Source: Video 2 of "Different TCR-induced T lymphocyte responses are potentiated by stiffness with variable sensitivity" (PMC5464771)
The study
The authors place primary human CD4+ T lymphoblasts (activated and expanded from blood of healthy donors) on polyacrylamide gels of 0.5, 6.4 or 100 kPa carrying chosen proteins, and test whether substrate stiffness affects the cells' behaviour and responses.

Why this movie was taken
It is one of a set comparing live cells on the three gels, with or without antibodies that stimulate the T cell receptor. Here the gel is the intermediate one (6.4 kPa), coated with ICAM-1-Fc alone, the ligand of the integrin LFA-1; no stimulating anti-CD3 or anti-CD28 antibodies are on it. Single panel, transmitted light, no fluorescent marker, in culture medium, filmed within the first 20-30 min of contact with the gel. One frame every 5 s; the printed clock runs from 0 to 500 s. 10x or 20x objective (which one is not stated); no scale bar.

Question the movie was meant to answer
How do individual T cells behave on this ICAM-1-coated gel over several minutes: do they change position or shape, and if so how fast and how far?

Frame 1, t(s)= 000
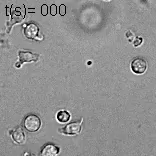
These are human CD4+ T lymphoblasts settling on a gel that offers them a single adhesive cue, ICAM-1. Activated T cells carry the integrin LFA-1, and from other work, ICAM-1 binding by LFA-1 lets them polarise even without antigen: actin polymerisation pushes out a thin lamellipodium at the front, LFA-1 couples that actin to the substrate, and myosin II contracts the rear into a knob-like uropod. With no anti-CD3 or anti-CD28 present, the T cell receptor should receive no deliberate stop signal, so the film probes what adhesion alone makes the cells do on a gel of intermediate stiffness.

The population is already mixed. Several cells have spread and broken symmetry: one in the upper left is flattened and angular with a small round knob at one end, possibly a uropod, and one in the lower group is elongated, with a tapering end and a thin spike at the opposite side. Others remain smooth spheres, probably not yet engaged with ICAM-1 or poorly adhesive; one cell near the top is far out of focus, so probably still above the gel. The small dark, shrunken bodies are probably dying cells or debris. A single frame shows polarity, not movement, so which end leads is still open.

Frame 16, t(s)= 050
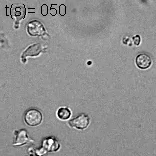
Adhesion to ICAM-1 alone is enough to make the polarised T cells crawl, and their direction settles which end leads. In the angular cell, the knob trails as the body advances away from it, supporting a uropod; the front repeatedly extends and withdraws thin projections. The elongated lower cell travels with its taper behind, while its leading spike is replaced by a broad, ruffled edge. Its neighbour with a small rear knob throws out wide, thin sheets by 50 s. Such remodelling within seconds probably reflects Arp2/3-driven actin bursts gripping through LFA-1, with myosin II pulling in the rear.

Both crawlers cover roughly half a cell diameter, perhaps 5-7 µm if a lymphoblast is 10-12 µm wide, or 6-8 µm/min. Part may be drift: smooth spheres also shift by about a third of a diameter without changing shape, and the suspended cell is swept off in a similar direction, suggesting fluid flow and weak adhesion.

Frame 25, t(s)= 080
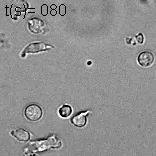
Polarity is dynamic here: the attached T cells keep remodelling their edges, but protrusion does not always become travel. The angular cell keeps its uropod and stretches, its front drawing out into a narrow point by 80 s. The knob moves about as far as the nearest-matched drifting sphere, while the tip gains roughly 4-5 µm if a sphere is 10-12 µm wide, so front extension probably outpaces rear retraction.

The formerly elongated lower cell instead pulls in its taper and rounds up, replacing its ruffled edge with one thin projection; its centre barely advances. Its knobbed neighbour folds away its sheets by about 65 s and becomes oval, with the knob now on a short neck. Both may be losing LFA-1 grip while cortical myosin pulls the edge in.

Smooth spheres still move without polarising, by different amounts and in slightly different directions, which fits flow acting on weakly held cells better than uniform stage drift. The adjacent clump also lengthens, though its cell boundaries are unclear.

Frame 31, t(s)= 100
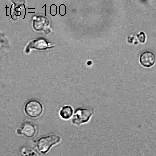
The crawling cycle now shows its other half, with rears catching up with their fronts. The angular cell's uropod advances about 4 µm, assuming spheres of 10-12 µm, while its tip gains only about 1 µm, so the body shortens and bunches up. Myosin II contraction with LFA-1 release at the rear would explain this.

The knobbed cell stretches and extends small frontal projections by 90 s, then compacts with its knob still trailing, having travelled roughly 5 µm. The nearest sphere moves about half as far in a different direction, so much of this is probably active migration. The rounded lower cell has respread: its thin projection broadened into an angular front, so its retraction was a pause, not lasting loss of grip.

The "clump" now resolves into a polarised T cell separating from a granular, possibly dying body; its rear retracts while its front holds. The unpolarised spheres shift only slightly, in differing directions.

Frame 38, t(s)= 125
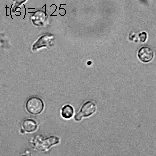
The attached T cells cycle between stretching and contracting, and two also turn. The lower cell with the angular front draws out into a spindle by 120 s, then its front shortens and its rear narrows into a knob on a neck, a clear uropod. This suggests LFA-1 still holds the rear while cortical myosin squeezes the body. Its centre gains about 4 µm on a redirected path.

The angular cell's uropod also catches up by about 4 µm and smooths into a taper, while its tip splits and reforms by 125 s as a broad, ruffled front facing a new direction. The cell that left the granular body keeps its tip in place as its opposite side becomes ragged, perhaps from collapsing membrane or a competing protrusion.

Two smooth spheres move 2-3 µm but the dark sphere only about 1 µm, each on its own heading, so uniform stage drift cannot explain them; the immobile specks cannot settle this, since they may be marks in the light path. The knobbed cell rounds up and shifts nearly as its neighbouring sphere does, so its movement now looks largely passive, weakening my earlier reading of active migration.

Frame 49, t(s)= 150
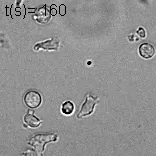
The T cells repeatedly replace their fronts, and in one cell polarity has probably reversed. In the cell that left the granular body, the ragged side becomes a broad sheet, then by 160 s an arm reaching back toward that body. The held end is now a dark knob that has shifted only about 2 µm, mostly sideways, so it now looks like a uropod; the ragged edge was a competing front, not collapsing membrane.

The cell with a uropod on a neck fans out, briefly contracts again, then extends a forked front by 4-5 µm while its rear gains only about 2 µm. LFA-1 probably still holds that rear back as actin assembles ahead. The angular cell tries successive side projections before a broad front turns it.

The knobbed cell grows a blunt projection toward its spherical neighbour and a thin spike, yet both cells shift about 4 µm in much the same direction. Its protrusions therefore seem to lack traction: drift probably carries it, while the two slow rears and the dark sphere, which moves only about 2 µm, argue against uniform stage movement.

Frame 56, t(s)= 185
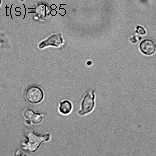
The T cell that left the granular body has completed its polarity reversal. Its uropod is dragged about 5 µm toward the ragged front (spheres taken as 10-12 µm), while the arm folds into a broad body with several short projections and the granular body moves away. Because it moves across the spheres' drift, this is the clearest active migration yet, at roughly 12 µm/min over 25 s.

The angular cell fans out, compacts by 175 s into a rounded body with a tubular uropod, then re-forms its front. Rear and front each gain about 3 µm, no further than the nearest-matched sphere, but mostly across the spheres' drift and along the cell's own front-rear axis, so this is probably crawling too. The fork-fronted cell replaces its two tips with one pointed front, and its rear now advances about 2 µm, probably as LFA-1 lets go.

In the knobbed cell, the blunt projection swells into a smooth lobe as the original body shrinks, leaving a waist. Cortical contraction is probably squeezing cytoplasm through; this looks more bleb-like than an actin-driven sheet.

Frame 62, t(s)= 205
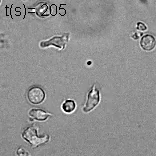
The crawling cells now advance in different phases. The pointed-front cell moves as a unit: its rear and tip each gain roughly 4 µm (spheres taken as 10-12 µm), or about 12 µm/min, while the dark sphere beside it moves about 2 µm in a different direction. Front protrusion and rear release seem coupled here. The angular cell instead holds its uropod almost still and fans its front forward by about 4 µm, probably actin pushing against an LFA-1-anchored rear.

In the reversed cell, the ragged front withdraws and the body swings sideways into a crescent, with a new lobe toward the knobbed cell. Its uropod stalls and broadens, so "completed" reversal was premature: polarity is still being renegotiated.

The knobbed cell loses its waist within 10 s, merges into one oval and lengthens its spike, its knob trailing. It moves 2-3 µm while the adjacent sphere moves about 1 µm, hinting at some regained traction, though the dark sphere drifts comparably.

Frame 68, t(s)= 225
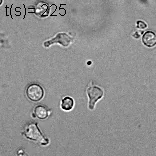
The attached T cells are reorganising their front-rear axis more than travelling. In the reversed cell, the crescent tightens into a wedge by 220 s: its lobe thins as it reaches the knobbed cell's rear, then pulls back, while the broad stalled end narrows to a dark knob opposite a ragged front. The straight edge between them suggests cortical tension from myosin II. The reversed polarity has probably been restored, with almost no net advance.

The pointed-front cell's rear swings about 4 µm sideways (spheres taken as 10-12 µm) and becomes a necked uropod as its front broadens; this is mainly turning, since its centre shifts about as little as the spheres. The angular cell's front branches and extends while its uropod holds; by 225 s the body compacts and the rear gains about 2 µm, probably contraction pulling against LFA-1 adhesion.

The knobbed cell withdraws its spike and rounds up, then forms a small projection on that side. Any regained traction has not become sustained crawling.

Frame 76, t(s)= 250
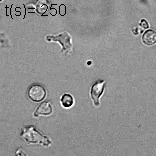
The T cells again convert side protrusions into new headings, and front selection now looks competitive. In the pointed-front cell, the front hollows between two horns by 235 s; one collapses while the other lengthens into a bent tip. Its uropod then follows by about 4 µm (spheres taken as 10-12 µm), against 1-2 µm for the spheres, so myosin-driven rear retraction probably follows actin's choice of side. The body narrows and brightens, perhaps thickening as it loses spread area.

The angular cell sends a thin projection sideways at 240 s that broadens into a ragged front, nearly at right angles to its uropod.

The knobbed cell respreads into a wedge. Its body advances about 3 µm while its knob shifts little more than 1 µm, so stretching from a lagging rear, not drift alone, points to renewed traction.

The reversed cell gains almost no ground. Its ragged front persists, but its knob breaks into small projections by 250 s, so my claim of restored polarity was too firm.

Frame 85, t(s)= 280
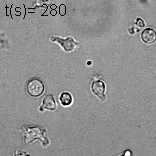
The knobbed T cell has now turned traction into crawling. Its knob and body each advance about 5 µm (spheres taken as 10-12 µm), roughly 10 µm/min, in a different direction from its neighbouring sphere (about 3.5 µm) and farther than the dark sphere (about 1.5 µm). The body rounds up while the rear catches up, then an angular front re-forms by 280 s, consistent with rear release followed by renewed actin protrusion.

The pointed-front cell mostly pivots. Its bent tip is replaced by a thin projection on the other side by 260 s, then by a ragged tuft, and its uropod swings about 5 µm the opposite way. Last interval's winning horn thus set only a brief heading. The angular cell likewise abandons its right-angled front and builds a new one nearly in line with its uropod, which gains 2-3 µm.

The reversed cell keeps its rear almost fixed. The fragmented knob regains a narrow tail, while several fronts extend and one edge arches inward, probably cortical tension between adhesions.

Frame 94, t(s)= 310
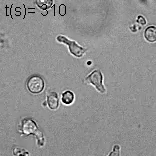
Three of the attached T cells now settle on one front-rear axis and move along it. The angular cell trims its frontal projections into a narrow leading edge. Its body gains about 6 µm (spheres taken as 10-12 µm), roughly 12 µm/min, while its uropod follows by only 4 µm and draws out into a tube, as expected if LFA-1 releases the rear slowly. The pointed-front cell turns its tuft into a lobe by 285 s, then a broad wedge. Its rear also advances 4-5 µm, so it crawls rather than pivots, although up to 2 µm could be drift, since the smooth spheres shift 1.5-2.5 µm.

The reversed cell absorbs its competing fronts and its arched edge, and its body pulls about 5 µm away from one long tail. This resolves the earlier contest, probably because a single actin front now prevails.

The knobbed cell loses its sheet, which seems to fold up by 290 s, then raises lobes to one side. Its knob catches up by 4 µm while its body gains less than 3 µm, so its crawl has slowed.

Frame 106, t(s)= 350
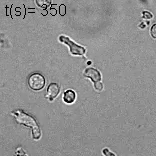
The T cells trade roles this interval: two sustain a crawl while another stalls. The reversed cell holds the single axis it chose last interval. A thin spike at its front by 330-335 s gives way to a ragged edge about 8 µm ahead (spheres taken as 10-12 µm), and its tail follows by about 5 µm. The body straightens, probably because LFA-1 now releases the rear at nearly the pace of actin protrusion.

The knobbed cell swings its knob from its side to directly behind it, then crawls about 6 µm (9 µm/min) past its sphere, which shifts only 2 µm. Last interval's slowing was therefore a pause for realignment.

The pointed-front cell briefly splits its front at 335 s, then rounds it off while the necked uropod gains about 4 µm, which suggests contraction-led catch-up. The angular cell fans, narrows and refolds its front without net gain, its uropod moving under 2 µm; by 350 s it extends only a thin projection. Stable polarity alone evidently does not guarantee travel.

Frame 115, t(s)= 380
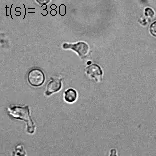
Rear retraction dominates now. The reversed T cell keeps its heading: its front widens into a ruffled fan and its uropod follows by about 5 µm (spheres taken as 10-12 µm), ahead of the leading edge's 3-4 µm gain. A side spike that appears by 365 s shrinks to a corner by 380 s, so this competing protrusion does not capture the axis.

The angular cell's uropod barely moves until about 365 s, then swings and advances nearly 5 µm in 15 s while its body rounds up. This abrupt release fits myosin II tension overcoming LFA-1 grip, with cytoplasm pushed forward. A thin new sheet then extends at its front.

The pointed-front cell pulls in its necked uropod, its rear shortening by about 6 µm against roughly 2 µm at the front, and ends compact with small ragged rear projections. Its polarity is probably weakening.

The knobbed cell fans out by 360 s, refolds and sprouts two projections by 380 s, but its body moves only about 3 µm, like its sphere, so its crawl is no longer clearly active.

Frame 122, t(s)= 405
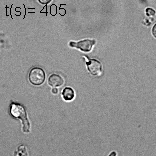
The T cells take different paths out of last interval's rear retraction. The angular cell keeps crawling: its uropod advances about 4 µm (spheres taken as 10-12 µm), roughly 10 µm/min, while its body gains about 3 µm. Its front first points toward the pointed-front cell, then swings away by 405 s; a gap stays visible between them, so contact is not seen to cause the turn.

The pointed-front cell withdraws its ragged rear by about 4 µm, keeping it at the same pole, and its body follows by a similar distance. By 405 s it has a curved projection some 5 µm long at the opposite pole, so its polarity is recovering, not fading as I suggested. It now overlaps a dark speck that has not moved since the start and does not shift as the cell meets it, so the speck is probably a mark in the light path, not an obstacle.

The reversed cell gathers its fan into one tapered tip by 395 s, then pulls it back. Its body brightens and probably thickens, as myosin contraction would do, while the uropod swings sideways without clear forward gain.

The knobbed cell loses its two projections and becomes a round body joined by a narrow neck to a smooth knob. Body and knob move about 4-5 µm, well beyond both spheres, so traction probably persists despite the rounding.

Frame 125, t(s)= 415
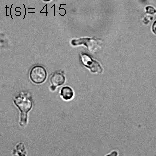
Three of the attached T cells open new fronts within 10 s, mostly out of compact shapes. The reversed cell balls up at 410 s while a folded sheet emerges ahead, then flattens behind a broad, ragged front. Front and tubular uropod each advance about 5 µm (spheres taken as 10-12 µm), against about 1.5 µm for the sphere. Last interval's thickening was therefore a brief pause, probably ended by an actin burst and rear release. The angular cell thins into a faint fan reaching about 5 µm farther, while its uropod gains only 2 µm and the body stretches into a tube.

The pointed-front cell's curved projection swells into a lobe as its original body narrows into a taper, and its centre gains about 2 µm toward the lobe. Cytoplasm is probably flowing into the new front, driven by cortical contraction behind it, while the rear has barely followed. The fixed dark speck shows unchanged within the lobe and the cell passes it without pushing it, so it does not impede the cell.

The knobbed cell sprouts small frontal projections and shortens its neck, but its body moves little more than the sphere, so traction is uncertain.

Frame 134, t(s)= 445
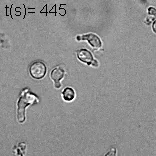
The attached T cells turn and reshape, and one finishes a crawling step. In the pointed-front cell, the tapered rear stretches until 425 s, then shortens abruptly into a short knob by 435 s, having been pulled in about 6 µm by 445 s (spheres taken as 10-12 µm). The body gains about 3 µm in the opposite direction to that rear and its ragged leading edge about 4 µm, so the same front leads throughout. This is rear release after front extension, probably myosin II tension overcoming LFA-1 grip. The outline simply slides off the fixed dark speck.

The angular cell narrows its fan into a projection that touches its neighbour's edge by 425 s, then rounds and bends that way while its uropod catches up by about 4 µm, as in rear release. The neighbour neither stops nor rounds up on contact. The reversed cell's front splits and hooks sideways, gaining about 4 µm there as two fronts compete; its uropod moves only 2-3 µm.

The knobbed cell tapers, then rounds up, its knob swinging behind; its body moves about 3 µm, like its sphere, so again without clear traction.

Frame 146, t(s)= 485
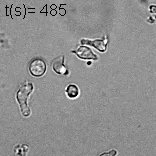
Front contests are resolving among the attached T cells. In the reversed cell, the side hook survives as a ragged edge until about 470 s, then is absorbed as the forward front sends out a thin spike. By 485 s one axis remains, and front and uropod have each gained about 4-5 µm (spheres taken as 10-12 µm).

The pointed-front cell keeps its rear, which draws out from a knob into a taper and advances about 4 µm, while its front spreads ragged sheets and then a spike at 485 s. The body itself gains only about 2 µm, so this is mostly rear catch-up with a renewed, turning front. Its outline is now clear of the fixed dark speck.

The angular cell folds up, then rebuilds a wedge-shaped front turned away from its neighbour, with its body and uropod advancing 4-5 µm.

The knobbed cell regains traction: its body moves 5-6 µm (about 8 µm/min) as a sheet spreads. Its knob swings and tucks in, covering about 10 µm, a third of it in the last 10 s, probably through myosin II contraction and rear release. The smooth spheres shift 2-3 µm.

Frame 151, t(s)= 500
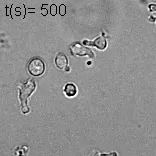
Polarised T cells keep crawling to the end of the film, each with the rear it has carried for minutes. The pointed-front cell's spike lengthens by 490 s, then gives way to a broad, ruffled sheet. Its body follows by about 4 µm and its tapered rear by about 3 µm (spheres taken as 10-12 µm), roughly 14 µm/min, as expected if the spike only probes and the sheet provides the traction.

The knobbed cell absorbs its sheet and becomes an oval with a trailing knob. Its body gains about 3.5 µm and its knob 2-3 µm, against 1-1.5 µm for the spheres, so some traction outlasts the rounding. The reversed cell's front frays into ragged points beside a sphere, its uropod following by about 2 µm. The angular cell mainly pivots as its frontal spike collapses to a tuft.

Over 500 s, ICAM-1 alone sustains bursts mostly of 8-15 µm/min over 20-30 s, broken by turning and front replacement, probably through LFA-1. In other work, activated human T cells on ICAM-1 average about 5 µm/min in a similar stop-and-go pattern [PMC3428288]. Several spheres never polarise, and this gel alone cannot reveal any stiffness effect.

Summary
These CD4+ T lymphoblasts meet only ICAM-1. Known from other work, T cells polarise spontaneously on ICAM-1 through LFA-1 [PMC2808253], which couples actin-driven fronts to the substrate while myosin II retracts the rear; none of these molecules is labelled here. At 0 s several cells are already polarised and others are smooth spheres. By 50 s the polarised cells crawl, trailing uropod-like knobs. They alternate stretching with rear catch-up, and fronts fold, split and compete, so headings change often (125-250 s). The cell that left a granular body reversed its axis from about 160 s, wavered at 205-250 s, then crawled with one tail from 310 s. The knobbed cell drifted at first but gained traction by 250-280 s. The pointed-front cell keeps the same rear from about 225 s; at 425-435 s that rear is pulled in within 10 s and the cell crawls on. All four followed cells still have a distinct rear at 500 s.

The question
The polarised cells change both position and shape. Edges remodel within 5-15 s. Bursts mostly reach 8-15 µm/min over 20-30 s, and the reversed cell surges about 5 µm in 10 s at 405-415 s. Comparing 0 and 500 s, the four followed cells end about 3.5-5 cell diameters from their start (roughly 35-60 µm if spheres are 10-12 µm), or 4-7 µm/min net. In other work activated human T cells on ICAM-1 average about 5 µm/min with stop-and-go motion [PMC3428288], and about 15 µm/min when chemokine is added [PMC3153890].

The answer is clear for shape and partial for migration. One smooth sphere is carried over 3 diameters and the dark sphere about 1.6, so passive transport may contribute substantially. The fixed dark speck cannot rule out stage drift, because it is probably a mark in the light path; the spheres' unequal, uncorrelated steps do rule out stage drift as the whole cause. The angular cell is the best evidence: it travels largely across the drift, and between 250 and 380 s moves about 5 µm against it while the nearest sphere goes about 10 µm the other way. Scale is assumed, cells are few, and one gel tests nothing about stiffness; polarised, uropod-bearing cells also appear in the companion ICAM-1 films on softer and stiffer gels.

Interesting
1. *Rears outlast fronts.* Fronts are replaced within tens of seconds, whereas the angular cell keeps the same rear end throughout, mostly as a knob and sometimes as a taper (125-150 s). The uropod may store polarity while fronts explore; in other work, T cells whose uropod is destabilised by microtubule loss turn more often [PMC2808253]. I am moderately confident of the pattern, less of the mechanism. Test: image F-actin and myosin II together, then inhibit ROCK or myosin II.

2. *Spheres drift unequally.* They move in broadly one direction, but by different distances. This could reflect flow acting on cells with different LFA-1 engagement or height above the gel. The unequal drift is clear; its cause is uncertain. Test: track beads, measure cell height, block LFA-1 and impose known flow. In other work, CD4+ T cells on ICAM-1 crawl upstream [PMC6527389]; here no followed cell ends upstream of its start, and only the angular cell gains ground against the drift for a time.

3. *Contact does not arrest these cells.* The angular cell's projection touches the pointed-front cell at about 425 s; neither rounds up, and both keep crawling and later travel side by side. The angular cell turns away only after about 445 s, so contact might steer fronts, but this is speculative with one example. Test: compare turning before and after contact in many pairs.

